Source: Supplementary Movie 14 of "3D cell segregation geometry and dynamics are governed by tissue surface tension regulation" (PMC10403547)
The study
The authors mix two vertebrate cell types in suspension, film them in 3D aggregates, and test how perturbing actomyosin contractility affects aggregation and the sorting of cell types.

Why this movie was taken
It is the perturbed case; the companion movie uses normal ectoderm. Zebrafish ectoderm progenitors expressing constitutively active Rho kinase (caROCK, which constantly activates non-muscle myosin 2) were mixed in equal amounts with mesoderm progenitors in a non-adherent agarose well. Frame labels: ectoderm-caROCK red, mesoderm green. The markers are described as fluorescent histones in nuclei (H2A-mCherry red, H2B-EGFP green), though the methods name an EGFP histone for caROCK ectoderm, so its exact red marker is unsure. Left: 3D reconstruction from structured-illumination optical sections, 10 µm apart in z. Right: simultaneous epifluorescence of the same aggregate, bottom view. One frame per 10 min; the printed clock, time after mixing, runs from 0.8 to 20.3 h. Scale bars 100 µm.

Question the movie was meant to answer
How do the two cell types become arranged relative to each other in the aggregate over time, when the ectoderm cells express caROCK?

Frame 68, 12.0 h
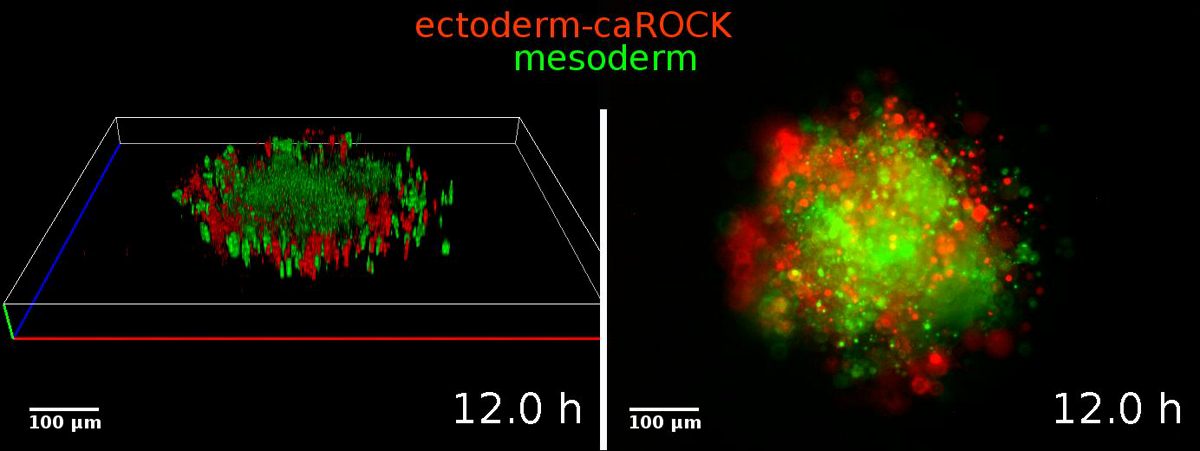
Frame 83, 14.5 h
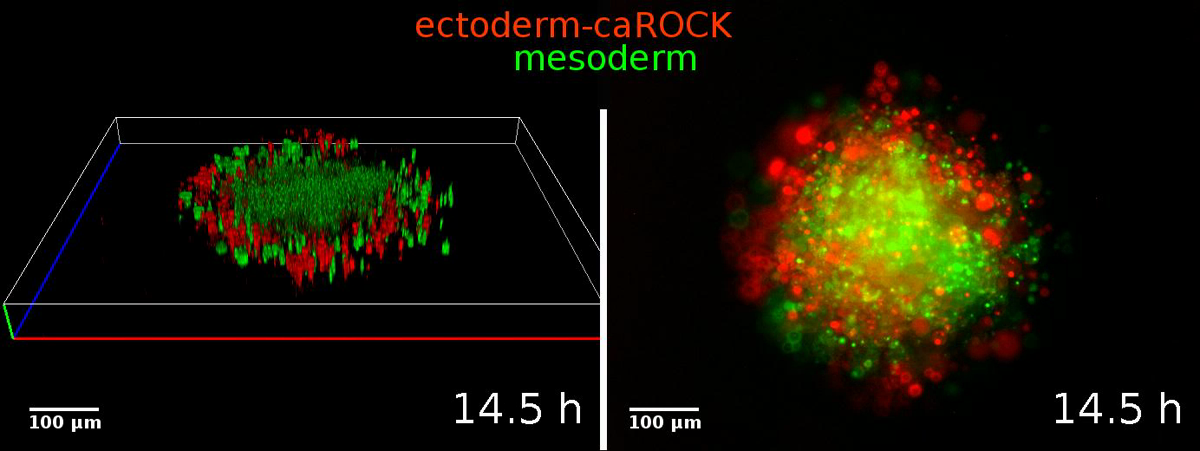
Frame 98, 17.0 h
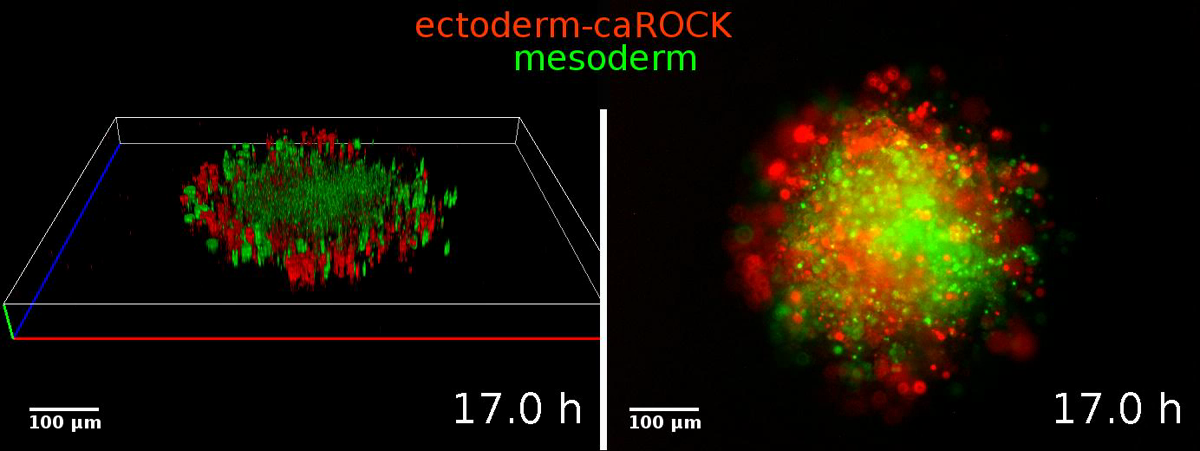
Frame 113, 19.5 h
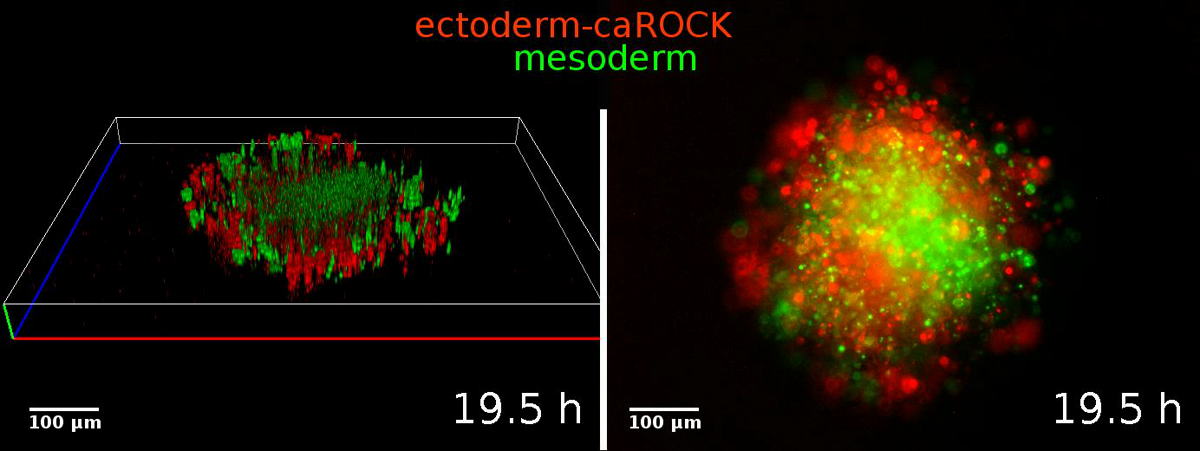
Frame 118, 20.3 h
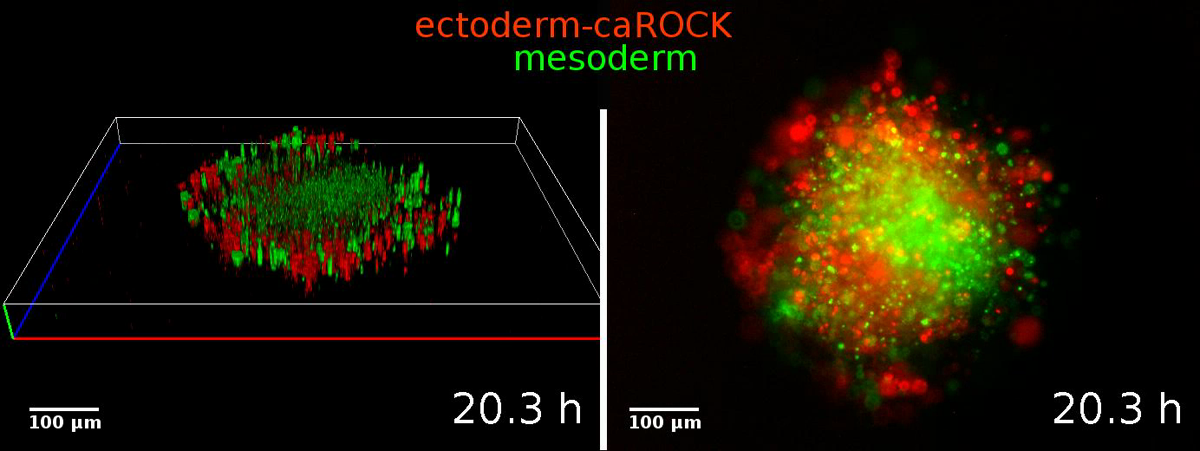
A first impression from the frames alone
An ectoderm body fixed in the mesoderm core becomes mottled with mesoderm-marker puncta. Seen: from about 11.3 h a round ectoderm-caROCK body, about 25-35 µm wide, sits in dense mesoderm. By about 14.5-15.2 h it is a mottled patch with several small double-labelled grains, and it keeps this look to 20.3 h. It shifts by only about 10-20 µm in 9 h, while neighbouring signal redistributes. Known: epithelial cells in early zebrafish embryos can engulf apoptotic fragments. Inference: this could be a retained ectoderm cell or small group accumulating mesoderm nuclear debris, a cell-in-cell structure, or a local ectoderm-mesoderm rosette. Plain overlap in depth is the main rival. Overlap predicts that the two signals would drift apart over hours, which is not obvious here. The notes mention trapped ectoderm bodies but not this gain of the second marker.

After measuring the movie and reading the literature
Green specks overlie, rather than fill, red body
In one aggregate, a round red (ectoderm) spot at the edge of the green (mesoderm) core came to look speckled over nine hours, but green tissue was spreading over the same side and the specks did not stay with the spot, so the most likely reason is cells overlapping in depth rather than uptake.

The first reader saw one round ectoderm-caROCK body in the mesoderm core turn speckled with mesoderm marker and suggested debris uptake, a cell-in-cell structure or a rosette. The deciding test, depth sections, cannot be run, and there is no membrane or death marker. What follows concerns one body in one movie.

The body is real. Its red disc, about 26 um across, can be followed at all 55 frames from 11.3 to 20.3 h with nearly constant brightness. It moves 30 um overall, mostly before about 14.5 h, then 10 um. It lies at the edge of dense mesoderm, with a mesoderm-poor side to the north-east. Two adjacent red objects stood there before 10 h, so it may be more than one cell.

Green inside it rises from about 105 to 186 grey levels. Mesoderm is spreading over that side: 10 of 72 neighbouring sites gained as much, all to the west and south, and in 0 of 55 frames is the body greener than all four surrounding quadrants. The spot it vacated brightens from 103 to 231 while its red halves. A green gain therefore does not need the red body. Against this reading, the body gained more than 62 of the 72 sites, its green is up to 17% above its ring, and it reaches the 89th percentile, about 1.3 standard deviations, of matched positions.

If grains were held, they should stay with the body. In frames 88-118 its green texture is less persistent than at 59 of 60 mesoderm sites after 1 h and 44 of 60 after 2 h. Artificial grains of matched strength fixed in the body would have been detected; weak ones would not. So the claim that the two signals do not drift apart fails at grain level, but faint or rapidly degraded debris remains possible.

Yellow grains are weak evidence too: isolated green spots in red-poor places carry a small red bump, through compression, bleed or true coincidence.

In the control movie, red bodies with local green excess are at least as common (overlapping tracks), so nothing ties the look to caROCK. The paper describes inverted sorting; I found nothing on engulfment or such bodies in the text passages, Figs 8 and 9, Supplementary Fig. 5 or the review file. Phagocytosis by early zebrafish epithelium and ROCK-driven entosis are known; neither is demonstrated here.

My reading is overlap of a long-lived ectoderm body with moving mesoderm in a widefield view, about 85% likely. The depth difference itself is inferred.

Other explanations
1. Uptake of mesoderm debris (about 5%). Needs: grains enriched and retained, inside a membrane. Enrichment: at most 1.3 SD. Retention: against, though faint or quickly degraded grains would escape. Membrane: cannot be run. FOR: zebrafish surface epithelium does engulf apoptotic targets; mild green excess at 14-16 h.
2. Cell-in-cell/entosis (about 2%). Needs a membrane marker: cannot be run. FOR: ROCK activity drives the inner cell into a softer host. AGAINST: this predicts the caROCK cell entering mesoderm, not gaining mesoderm grains.
3. Rosette or small mixed cluster (about 6%). FOR: two red objects precede the disc. AGAINST: green is not stable in the body frame. Cell exchange within a cluster is not excluded.
4. Codec or channel bleed alone (about 2%, but a contributor to yellow grains). FOR: red bump at green spots. AGAINST: red bleeding into green cannot cause the rise, because green was below its surroundings early with the same red excess.
5. Focus jump, rescaling, bleaching: whole-field green texture drifts only 7.9 to 9.1, saturation under 1%.

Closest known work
PMC13522565 (opened by keyword), nearest for uptake: zebrafish embryonic surface epithelium phagocytoses Bax-induced apoptotic cells from blastula stage, in vivo, with membrane markers and visible phagosomes. Same organism and similar starting stage; differs in that no uptake is shown here. Nothing is left as new.
PMC10403547 (source, opened): same movie; reports sorting, not this body.
PMC5450835 (opened by keyword): zebrafish ectoderm/mesoderm aggregates by confocal; its "engulfment" is tissue envelopment.
PMC11059358 (opened by keyword): entosis; ROCK acts in the internalising cell; different cells and direction.
PMC12524069 (opened by keyword): two-colour entosis assay in cancer lines.
PMC8085119 (not opened; abstract): mouse blastomeres remove apoptotic neighbours.

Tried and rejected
A first persistence test with implants of 40 grey levels had no power (synthetic equal to real); redone with stronger and amplitude-matched implants, which were detected, and then limited to frames 88-118, when the body is nearly still, against 60 sites. Plain inside/ring ratio looked like enrichment (1.17), but the ring includes a dark north-east side (76-133 v 163-222 on the west after frame 82), so plane-corrected excess with matched nulls was used. Phase-correlation drift of green was far from body motion in frames 64-88 but within 2-4 px later; not relied on. Fine-scale red/green correlation in the body is near zero (-0.15 to +0.24 block means). The body could not be found in the 3D panel.

